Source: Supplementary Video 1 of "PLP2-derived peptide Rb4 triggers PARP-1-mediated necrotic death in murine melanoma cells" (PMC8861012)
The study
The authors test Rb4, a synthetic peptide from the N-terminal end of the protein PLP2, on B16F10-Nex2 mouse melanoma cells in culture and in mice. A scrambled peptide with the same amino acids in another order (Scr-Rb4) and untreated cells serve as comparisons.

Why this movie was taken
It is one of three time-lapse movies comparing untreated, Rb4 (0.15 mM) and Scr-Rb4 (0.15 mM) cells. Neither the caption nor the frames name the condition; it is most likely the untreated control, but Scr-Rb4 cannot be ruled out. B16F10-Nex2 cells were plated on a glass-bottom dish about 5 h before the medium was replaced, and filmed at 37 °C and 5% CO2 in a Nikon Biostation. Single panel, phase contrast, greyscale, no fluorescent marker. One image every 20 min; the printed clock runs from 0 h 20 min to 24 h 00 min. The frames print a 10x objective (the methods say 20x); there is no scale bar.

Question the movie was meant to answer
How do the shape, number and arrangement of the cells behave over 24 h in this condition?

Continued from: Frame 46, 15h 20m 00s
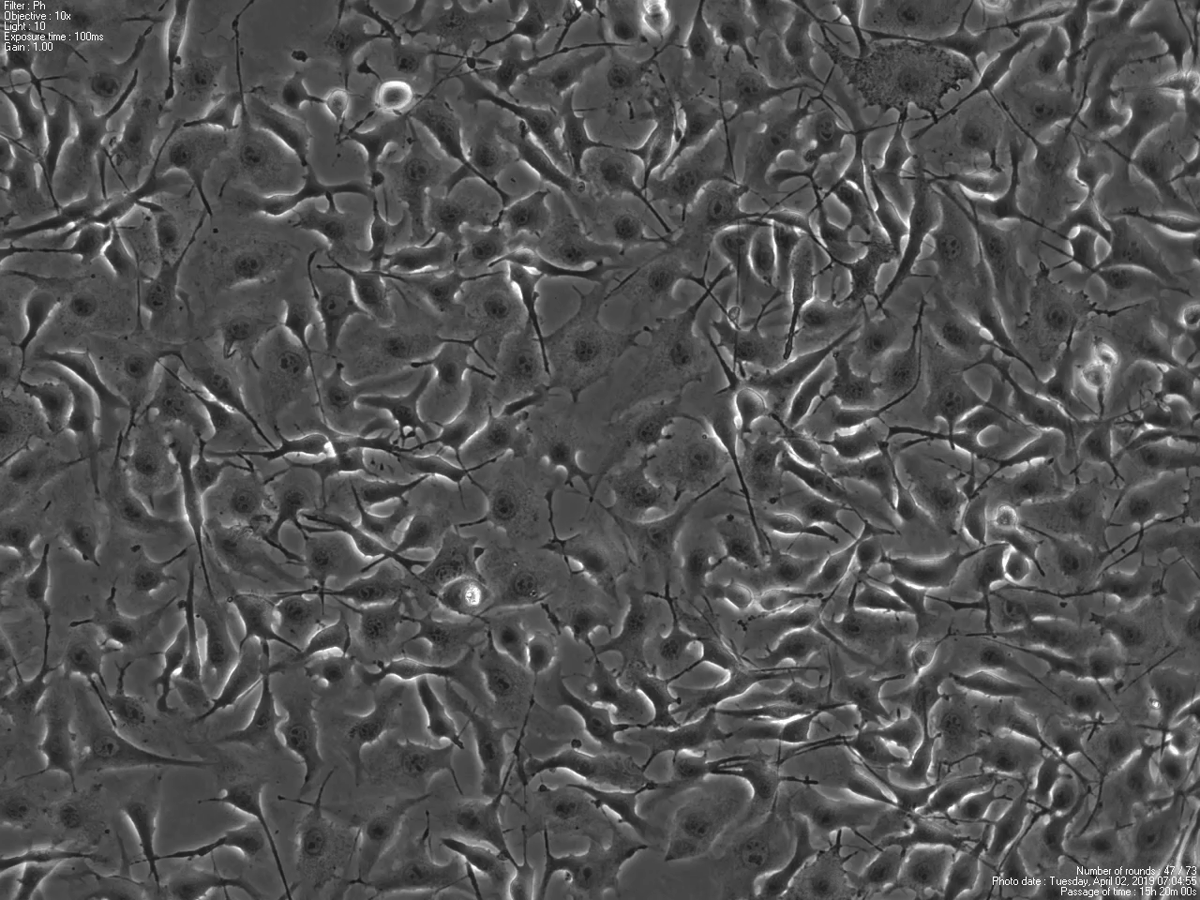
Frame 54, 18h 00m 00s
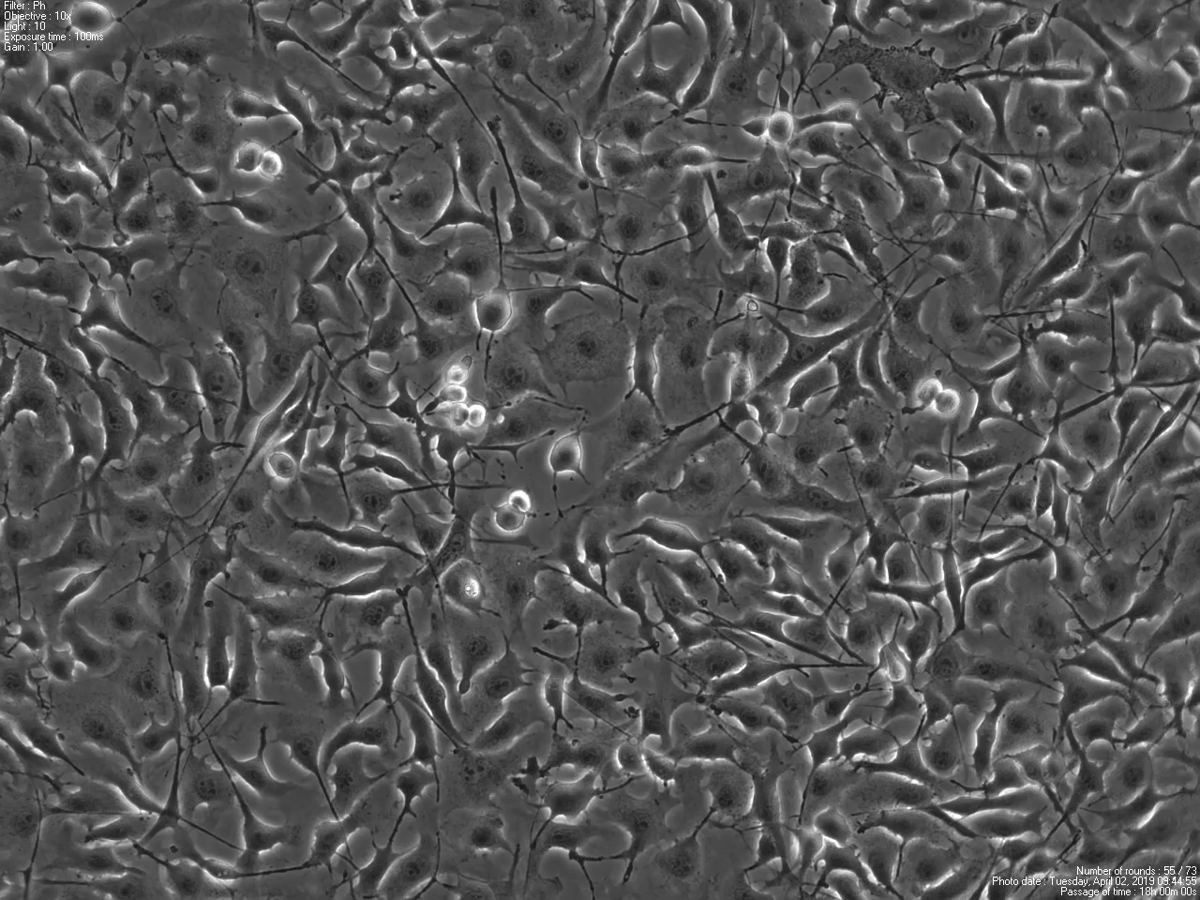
The melanoma cells are now closing the last sizeable gaps while still dividing, so crowding has not yet imposed an obvious brake. The lower-left and lower-central openings seen at 15 h 20 are largely occupied by 18 h, and more thin processes cross neighbouring cells. B16 lines typically show weak contact inhibition, which would fit, but this movie does not test it.

Mitoses cluster near the centre at 18 h. Two adjacent cells drawing in at 17 h 40 have become two touching doublets, perhaps sisters still in step from a shared birth, and a nearby round cell has become another doublet. Several single round cells are probably earlier in mitosis.

The broad central cell barely moves, whereas its granular counterpart near the upper edge is reshaped into blunt arms and spikes between pressing neighbours. It keeps a clear nucleus and much of its footprint, so remodelling under crowding, or stress, fits better than degeneration. The cell that recovered from long rounding stays spread and now appears to hold two nuclei, which would fit leaving mitosis without cytokinesis, though overlap with a neighbour is possible.

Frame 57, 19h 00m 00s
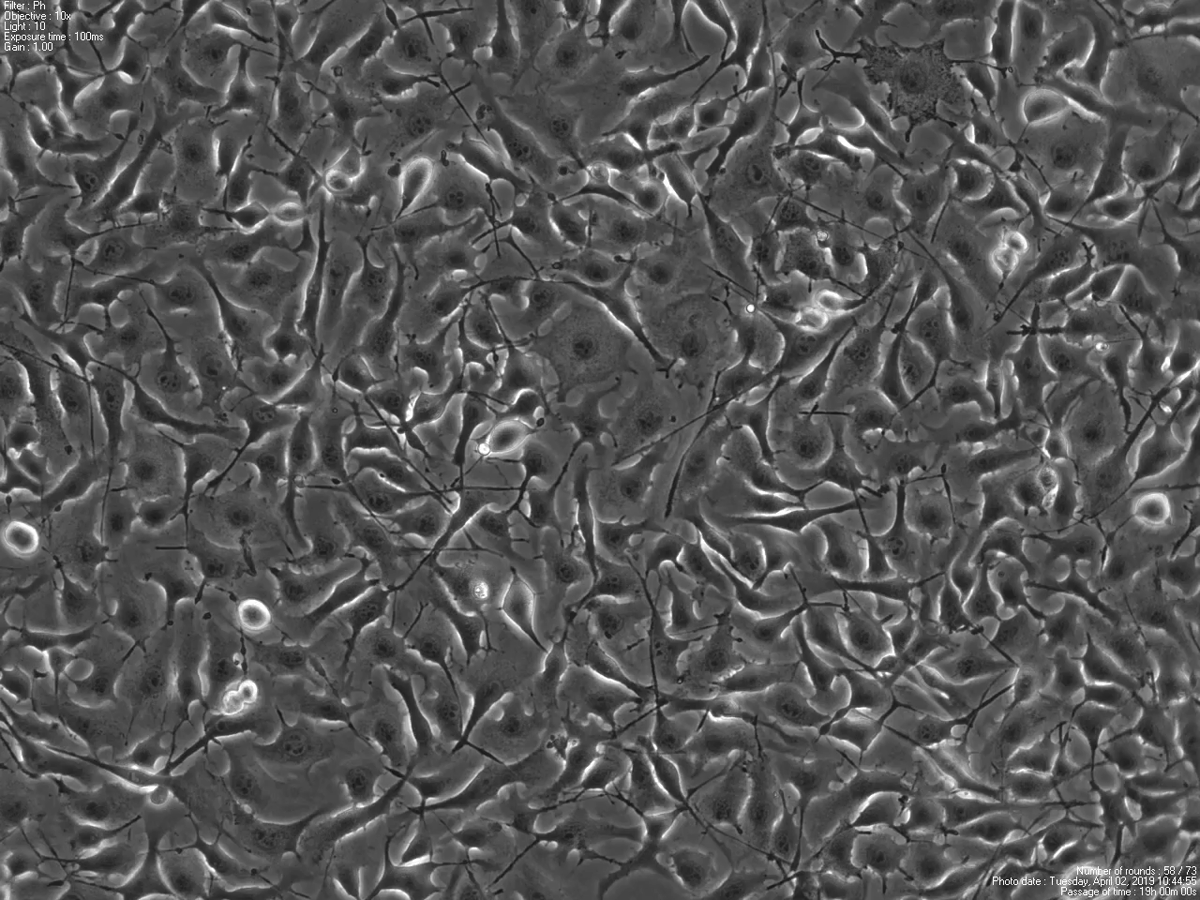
The melanoma cells are still dividing quickly in a nearly continuous layer, so crowding has not visibly slowed them. All the central doublets of 18 h have lost that shape by 18 h 20. At 18 h 40 at least three doublets and a round cell stand out in the lower right, where most cells were flat 20 minutes earlier. By 19 h these too are gone, and small attached cells occupy the upper site, probably new daughters. Fresh round cells and a doublet elsewhere keep the cycle going.

Migration continues in the narrowing spaces: a long, curved spindle now lies along and between two broad central cells, which barely move.

The ragged granular cell near the upper edge becomes more compact, yet its nucleus is clear and it stays attached, so contraction or remodelling still fits better than degeneration. A small bright sphere where the central doublets divided is probably shed debris, though a dying fragment is possible.

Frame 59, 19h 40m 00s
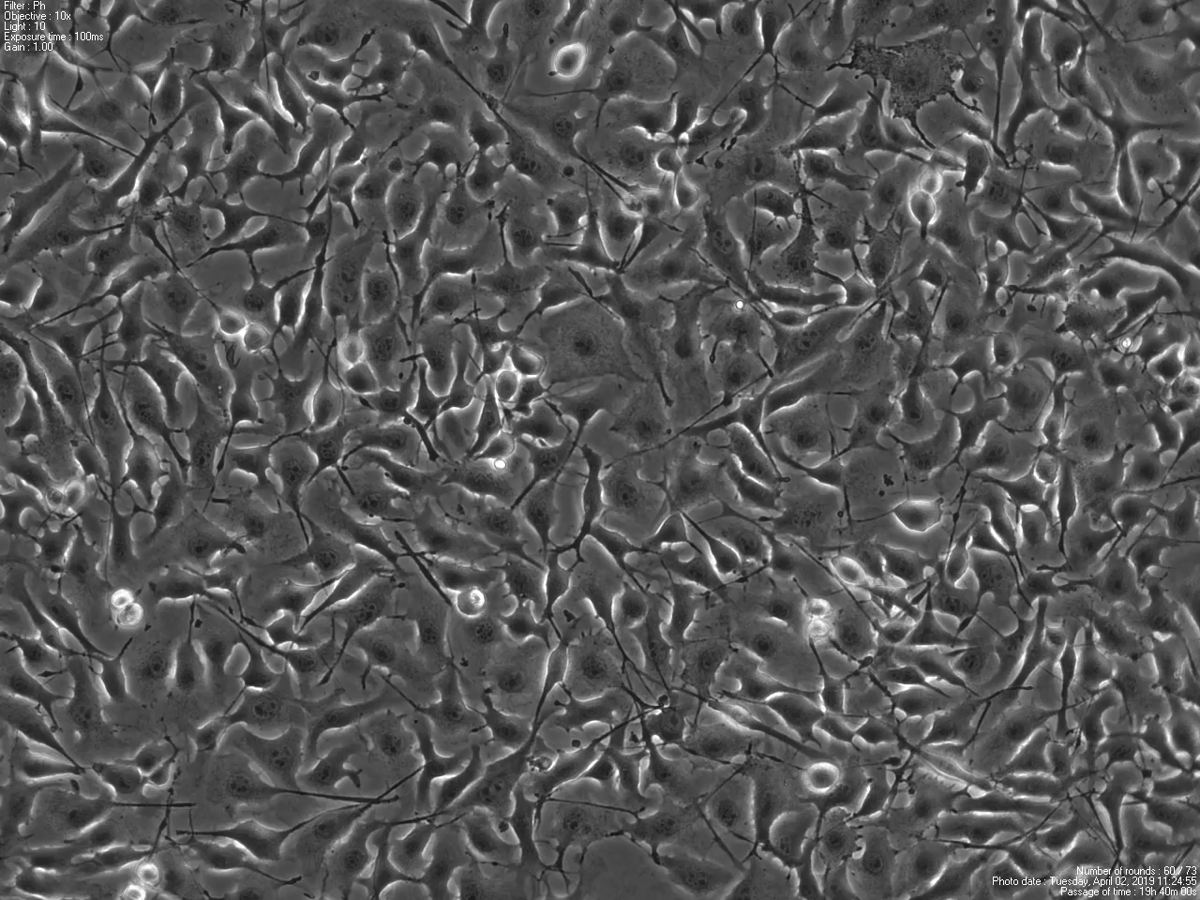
The melanoma cells go through another dense burst of mitoses, which the nearly continuous layer absorbs. An elongated, bright cell left of the broad central cells at 19 h is a doublet by 19 h 20, and no bright pair remains there by 19 h 40. More than ten rounded or paired cells are visible at 19 h 20. Mitotic cells can therefore still round up, divide and regain adhesion among tightly packed neighbours.

The cell with the engulfed granular body joins in. Flat at 19 h, it is round on thin retraction fibres at 19 h 20, and by 19 h 40 two smaller halves lie together, the body in one of them. If this is the same host that split at 6 h 20, its cycle lasted about 13 h, so carrying the body did not stop it.

Adhesion is not lost completely: toward the upper right, a teardrop-shaped round cell keeps a thin stalk on the substrate and becomes a tethered pair. The stalk is probably a retraction fibre that could guide respreading.

One broad central cell stays put, but its neighbour now appears narrower or partly overlain, so immobility is not permanent. The ragged cell near the upper edge changes outline yet stays attached, fitting remodelling rather than death.

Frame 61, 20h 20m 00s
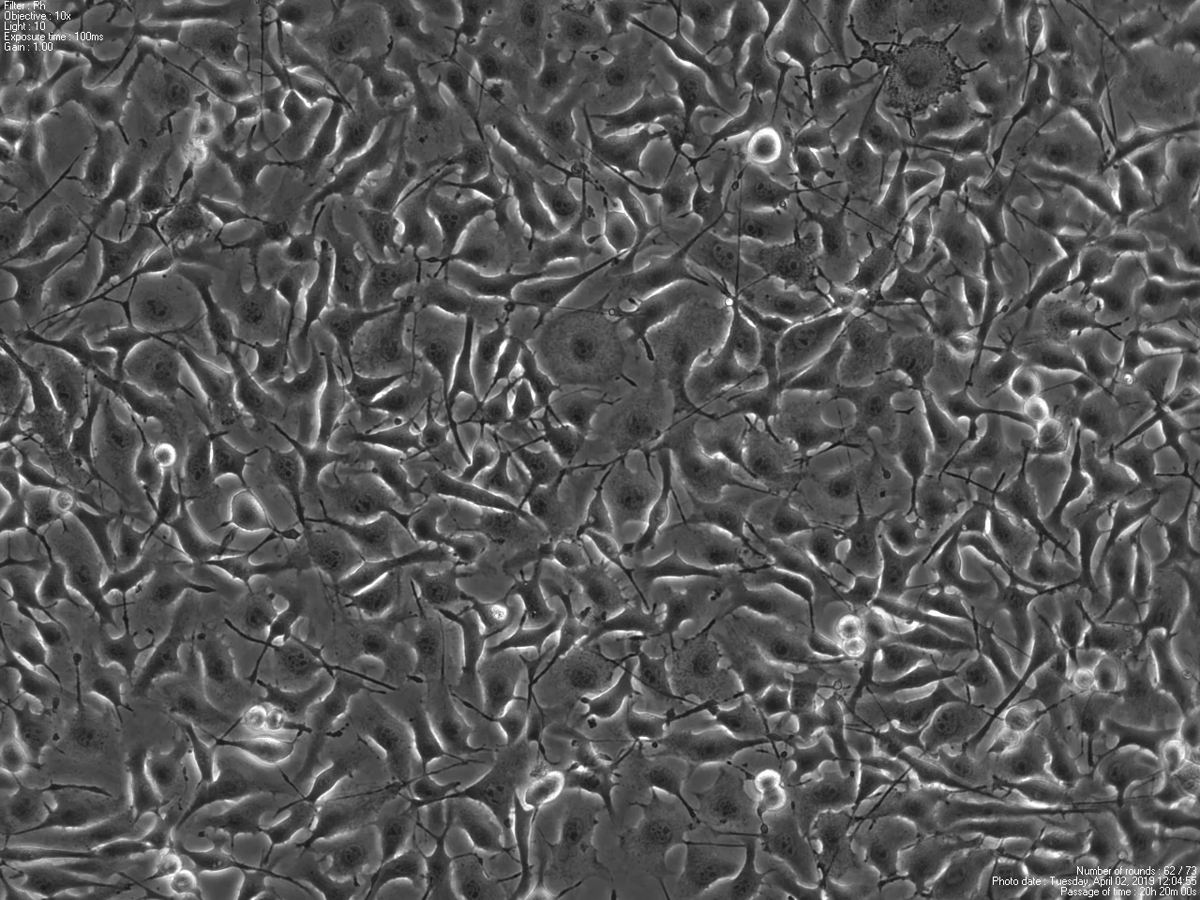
The melanoma cells complete another round of divisions inside a nearly full layer, and neighbours do not visibly delay cleavage. In the lower right, a cell drawing in beneath a broad flat cell at 19 h 40 is a pair at 20 h and no longer bright by 20 h 20. Three round cells at 20 h, one above this area and two within it, are pairs 20 minutes later. The tethered pair toward the upper right loses its doublet form by 20 h, which fits respreading along its attachment.

Left of centre, the granular body goes with one daughter of its divided host. At 20 h and 20 h 20 it sits in a small cell with short processes, while flat cells cover the rest of the site, so inheritance of the body looks unequal.

The broad central cell holds its place among spread neighbours. The ragged cell near the upper edge draws in around a clear nucleus, leaving branched spikes. These are probably retraction fibres, so contraction with retained adhesion fits better than death.

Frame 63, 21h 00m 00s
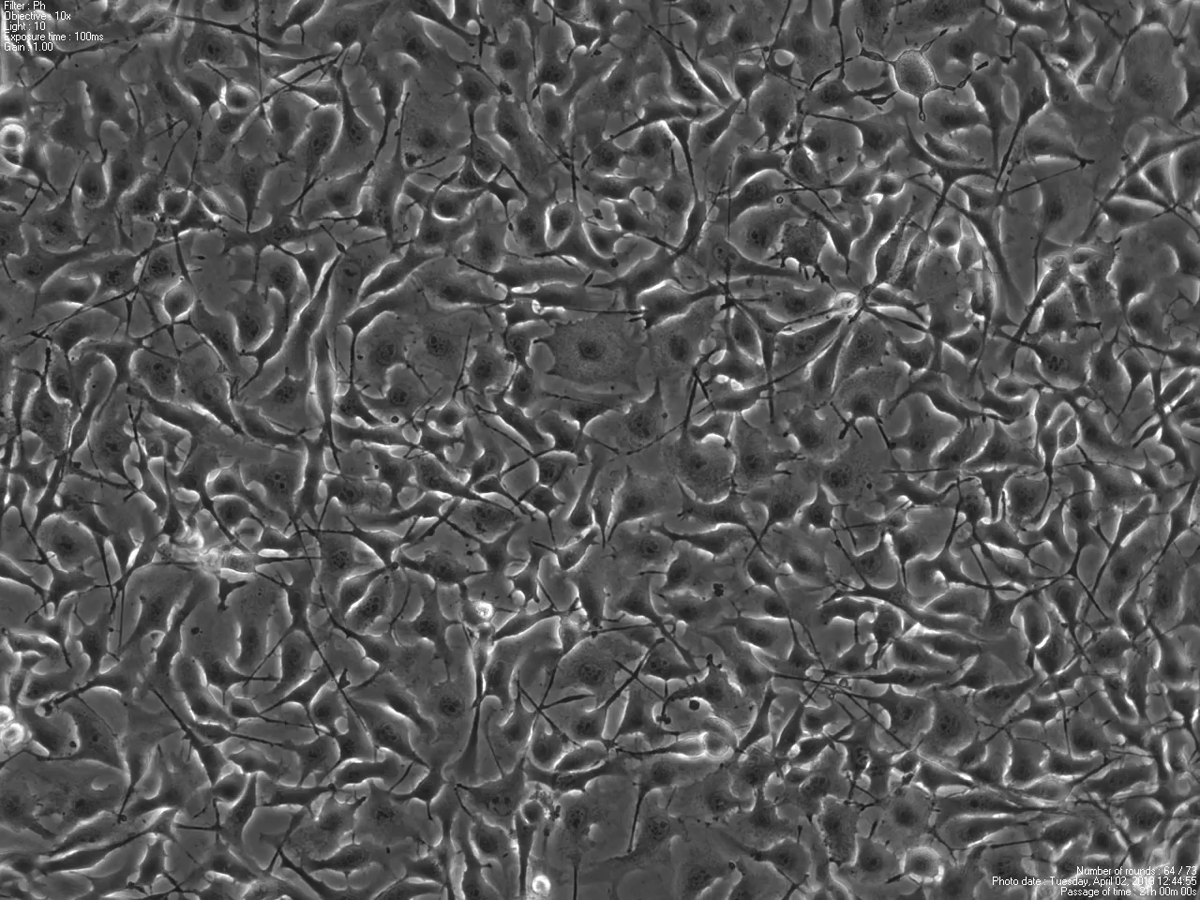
The melanoma cells still divide and respread within the packed layer, though fewer are rounded at 21 h than at 20 h 20, a fluctuation too small to show that crowding is slowing the cycle. In the left half, a cell drawing in at 20 h 20 is a pair at 20 h 40; by 21 h, small attached cells with visible nuclei, probably its daughters, lie there. Just below, an elongated bright cell gives way to a granular, ruffled cluster, perhaps late cytokinesis with blebbing, though cell death is possible.

The ragged cell near the upper edge stays broad until 20 h 40, then shrinks by 21 h to a compact, smooth, bright-edged body on long branched threads, and its nucleus is no longer distinct. Actomyosin probably pulled it in while old adhesions held the retraction fibres. A lost nuclear outline and intact fibres fit mitotic rounding, with detachment or death as less likely alternatives.

The granular body left of centre persists in or on its small attached host. The broad central cell stays put, its margin now straighter against crowding spindles.

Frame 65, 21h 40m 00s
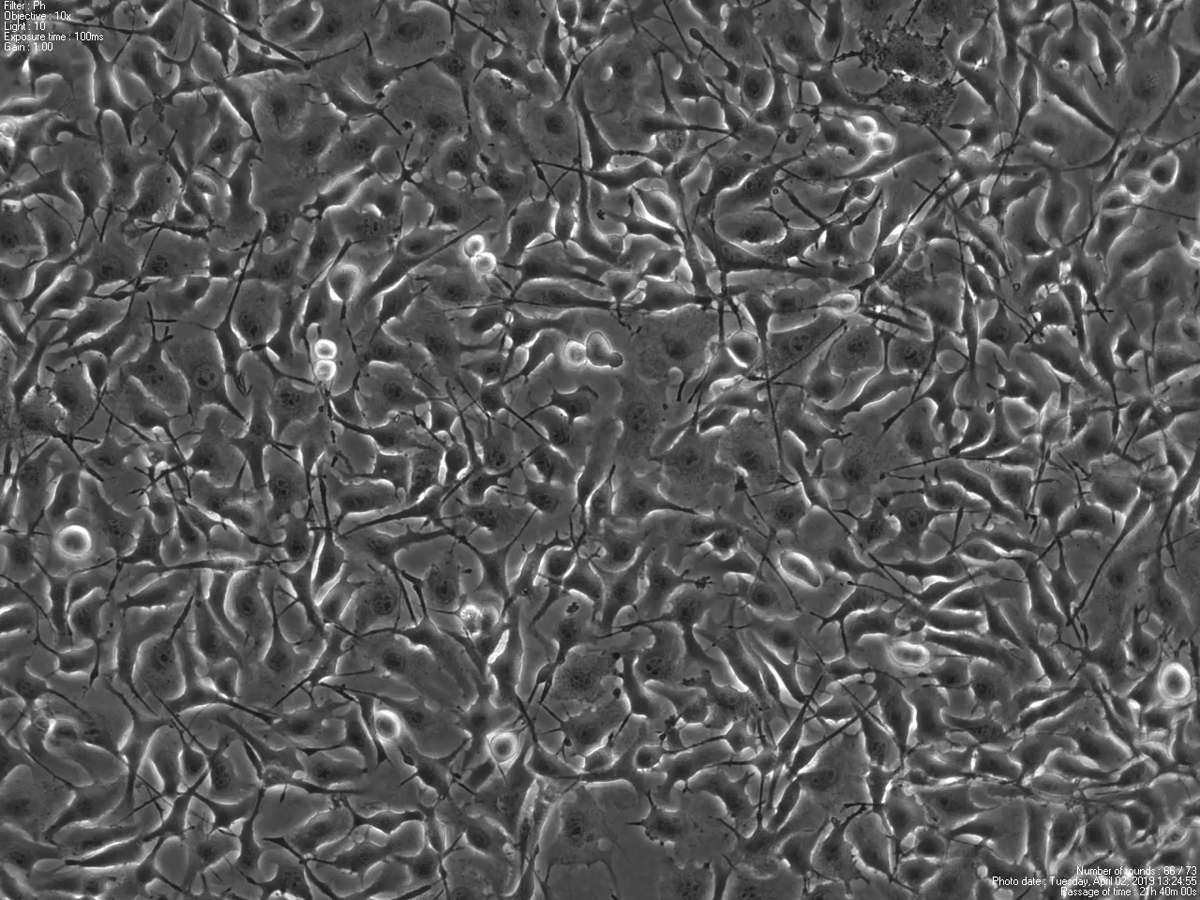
The melanoma cells now dismantle two of their most stable anchorages to divide. The broad central cell, which had barely moved for hours, pulls its spread margin in to a small, spiky body by 21 h 20, probably as adhesions let go under actomyosin tension. By 21 h 40 a bright sphere and a smooth, lobed body lie there. This could be an uneven or out-of-focus cleavage, or blebbing before detachment; one frame cannot separate them.

The ragged cell near the upper edge has already split. At 21 h 20 two dark, granular cells face each other across a bright, beaded seam where one rounded body lay at 21 h, and by 21 h 40 both are wider, each with a darker central nucleus. They are probably daughters respreading along the old retraction fibres, which in other cultured cells guide respreading into the mother's footprint (PMC7614879). Its raggedness was therefore no sign that it had left the cycle.

Elsewhere division picks up again. Two round cells at 21 h 20, one above and left of the central cell and one below the ragged cell, are doublets 20 minutes later, among many newly rounded cells. The ruffled cluster at left has gone by 21 h 20, leaving attached cells, which favours late cytokinesis over death.

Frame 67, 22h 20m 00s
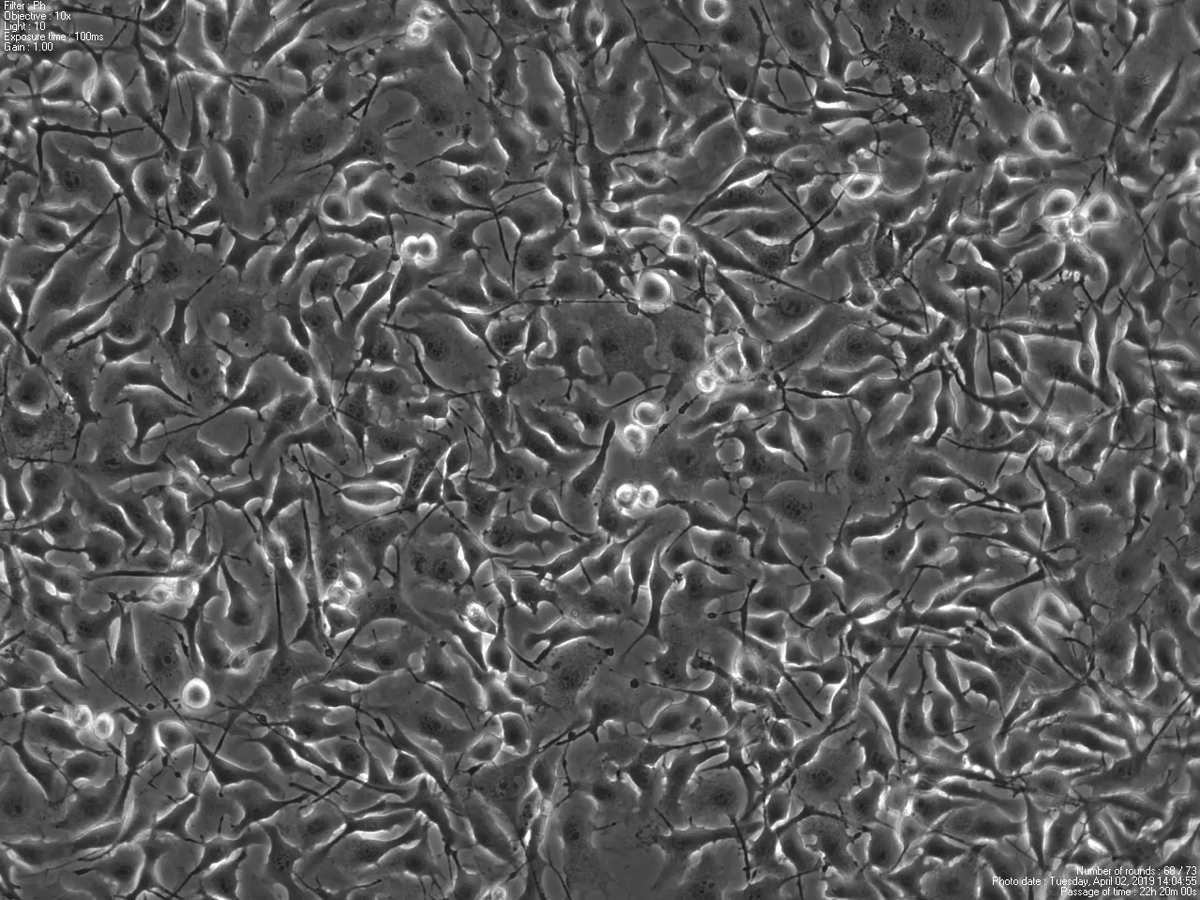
The broad central cell now looks to have divided rather than failed. Where the bright sphere and lobed body lay at 21 h 40, two flat, nucleated halves face each other across a straight seam by 22 h, and spread cells still cover the site at 22 h 20. This makes blebbing before detachment unlikely; the uneven pair was probably late cleavage. The daughters probably regain a large footprint within 20 minutes by rebuilding lamellae and adhesions, so hours of stable anchorage did not prevent mitosis.

Surrounding melanoma cells follow the same sequence. Below this site, one is round at 22 h and paired at 22 h 20; another, lower left of centre, is round at 21 h 40, paired at 22 h and no longer bright by 22 h 20.

Near the upper edge, the two granular daughters are broad and flat by 22 h, each with a dark central nucleus, and still share a seam beaded with small bright gaps. By 22 h 20 they have begun to part. The granular body left of centre stays with its small attached host, which shows no further division.

